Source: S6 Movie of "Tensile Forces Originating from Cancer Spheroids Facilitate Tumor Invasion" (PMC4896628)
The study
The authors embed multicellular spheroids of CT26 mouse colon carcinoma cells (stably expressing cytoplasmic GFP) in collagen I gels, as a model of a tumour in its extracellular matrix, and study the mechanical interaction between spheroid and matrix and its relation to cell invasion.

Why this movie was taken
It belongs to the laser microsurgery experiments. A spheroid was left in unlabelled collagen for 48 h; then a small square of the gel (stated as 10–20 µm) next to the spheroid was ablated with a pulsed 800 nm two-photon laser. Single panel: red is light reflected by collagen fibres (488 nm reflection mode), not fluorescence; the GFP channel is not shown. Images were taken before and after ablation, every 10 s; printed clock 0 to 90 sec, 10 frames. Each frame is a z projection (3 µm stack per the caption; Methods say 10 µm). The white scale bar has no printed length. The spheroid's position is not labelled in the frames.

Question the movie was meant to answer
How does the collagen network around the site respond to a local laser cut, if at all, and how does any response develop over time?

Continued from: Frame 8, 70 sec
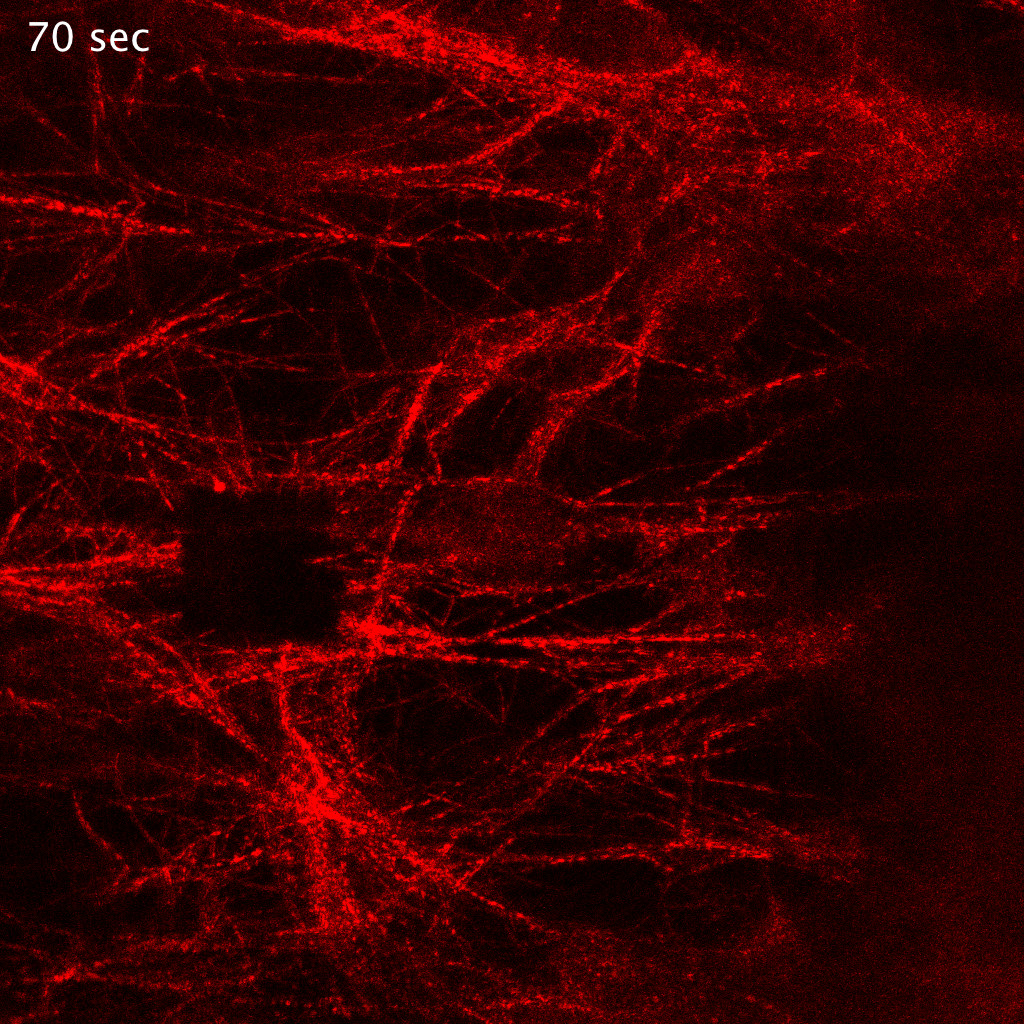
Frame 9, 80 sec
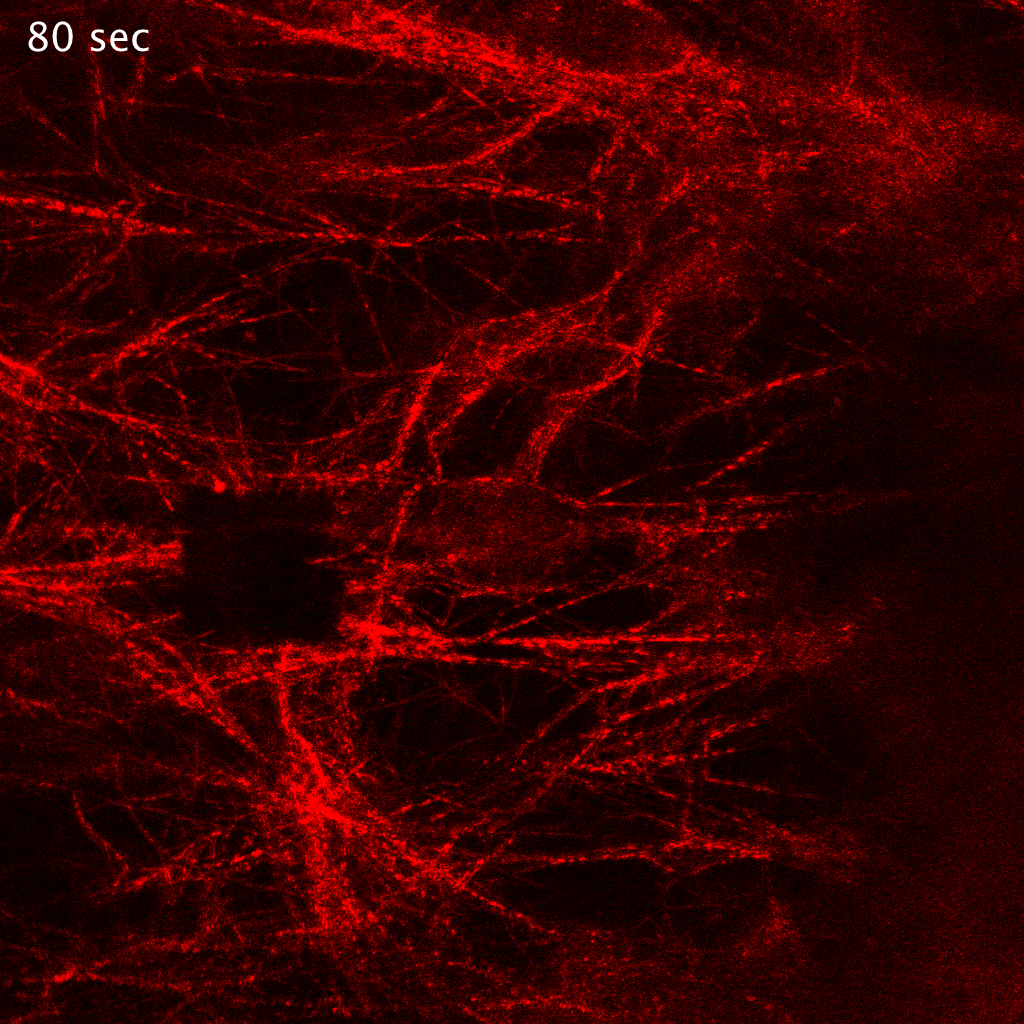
The collagen network does not visibly move, about 70 s after the first post-cut frame. The free stump and the loose fibril keep their positions, and the node and long bundle shift by only about 0.2–0.3% of the gap's width, still toward the presumed spheroid side. Otherwise the changes along the fibres are only speckle flicker.

The loose fibril pointing into the gap also keeps its angle. It has no visible anchor at its tip, so its stiffness and its attachment at the base probably hold it there, although its tip could be attached out of plane.

The gap's straight edges say little about how much tension was released. The laser defines them as it removes collagen, and fibres that recoil while they are being cut still end at the same line. Movement of the surviving fibres is the better measure, and it shows a modest release: by now about a sixth of the gap's width at the node, and much less at the stump. Because the cut is small, more tension may remain in the uncut bundles around it.

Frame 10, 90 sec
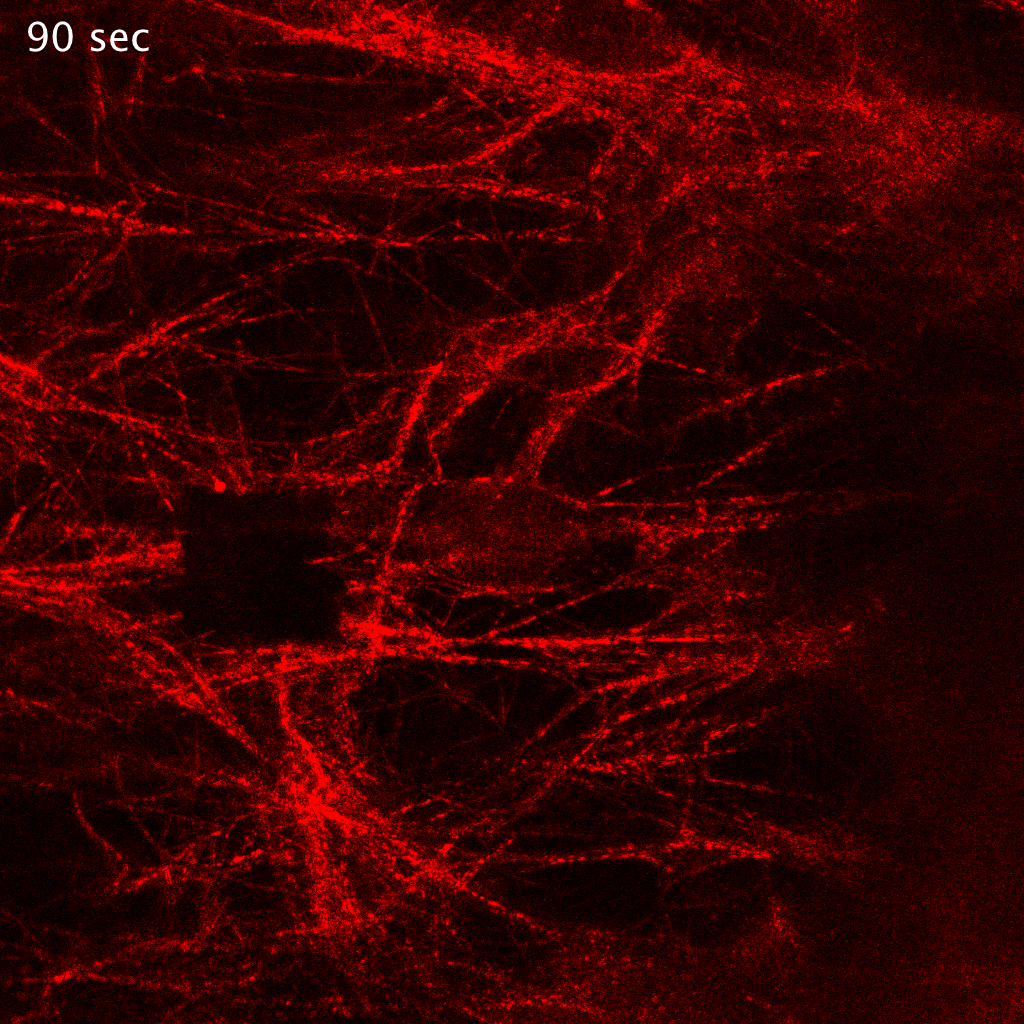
The collagen network ends the movie almost at rest, about 80 s after the first post-cut frame. The severed stump, the loose fibril and the node at the gap's corner show no movement clearly above measurement error in this last interval, and the arching bundles around the hazy oval body keep their curvature.

Taken together, the cut set off a local recoil that decayed over about 10 s per step. The node and long bundle on the presumed spheroid side have moved by about a sixth of the gap's width, nearly nine-tenths of it by 30 sec, then crept by about 2% more. The opposite stump has drawn back by about 4%, nearly all by 30 sec. My leaning toward a network whose alignment needs no tension was therefore wrong: these fibres carried load, though crosslinks or plastic rearrangement may also hold part of the pattern. The uncut bundles below the gap probably stopped it from opening further. A longer cut across the radial bundles, compared with cell-free gel, would show whether the spheroid supplied the tension. Any response of the cells to the lost fibres would probably take longer than this recording.

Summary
Collagen I fibres carry tension well and buckle easily in compression. CT26 cells can align them by pulling, and crosslinks can then preserve that pattern. At 0 sec, bundles converge on dense nodes, and many run toward a fibre-poor zone that is probably the spheroid. By 10 sec the laser has removed a nearly square piece of matrix, and the fibres around it have already recoiled.

On the presumed spheroid side, the surviving node and its long bundle have moved by about 9% of the gap's width at 10 sec, 13% at 20 sec, 14–15% at 30 sec and 16–17% at 90 sec. The bundle stays straight, swings about its spheroid-side end and slides toward the spheroid along its whole length. The opposite stump draws back by 2–3%, reaching nearly 4% by 30 sec, and a slanting bundle next to it swings outward by up to 5%. The lower node and the intact bundle below the gap move only 1–2%, and distant fibres stay put. Thin branches beside the node regroup by about 30 sec, and the gap opens slightly without closing again.

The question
The network responds locally and modestly, with a recoil that decays. More than half of the node's movement is over by 10 sec. The later steps shrink to a little under half each time, a relaxation time of about 10 s, followed by a slow creep of about 2% of the gap's width between 30 and 90 sec. Frames 0–30 sec show the recoil; 30–90 sec show the near-plateau. This fits release of stored tension on both sides of the cut, slowed by fluid drag or slipping contacts and limited by uncut fibres. It does not fit a slack network.

The movie answers the question of response well, but 10 s sampling misses any sub-second elastic part, and the moment of the cut is not recorded. A single cut without cell-free gel cannot show that spheroid contraction caused the tension. In other work, remote collagen alignment by tumour spheroids required Rho kinase and myosin II contractility [PMC4773852], so that source is plausible. Invasion is not tested.

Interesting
1. The recoil is two-sided but unequal: the spheroid-side node moves about four times as far as the opposite stump. The stump may be better crosslinked, or the node side more compliant or pulled harder. The long bundle's similar lengthwise shift along its whole length suggests that the pull comes from beyond it, toward the presumed spheroid, rather than from stretch within it. Sure of the asymmetry, unsure of the cause. Test: track fibres at sub-second intervals after radial and tangential cuts, with and without myosin inhibition.

2. A hazy oval body lies among arching fibres and shifts by only about 1–2% of the gap's width, although the bundle just beside it moves far more. It may be an invading cell held in a collagen pocket, whose fibres shield it from the lost load. Low confidence that it is a cell. Test: view the GFP channel in 3D for an hour after cutting, with a membrane label.

3. A compact, strongly reflecting spot, not visible at 0 sec, sits on the gap's edge near one corner from 10 sec, shifts slightly outward with its fibres and dims somewhat by 90 sec. It could be laser-denatured, condensed collagen, which might stiffen the edge and hinder recoil there, or simply debris stuck to fibres. Sure it is there, unsure what it is. Test: collagen-hybridizing peptide staining, second-harmonic imaging and lower laser power.

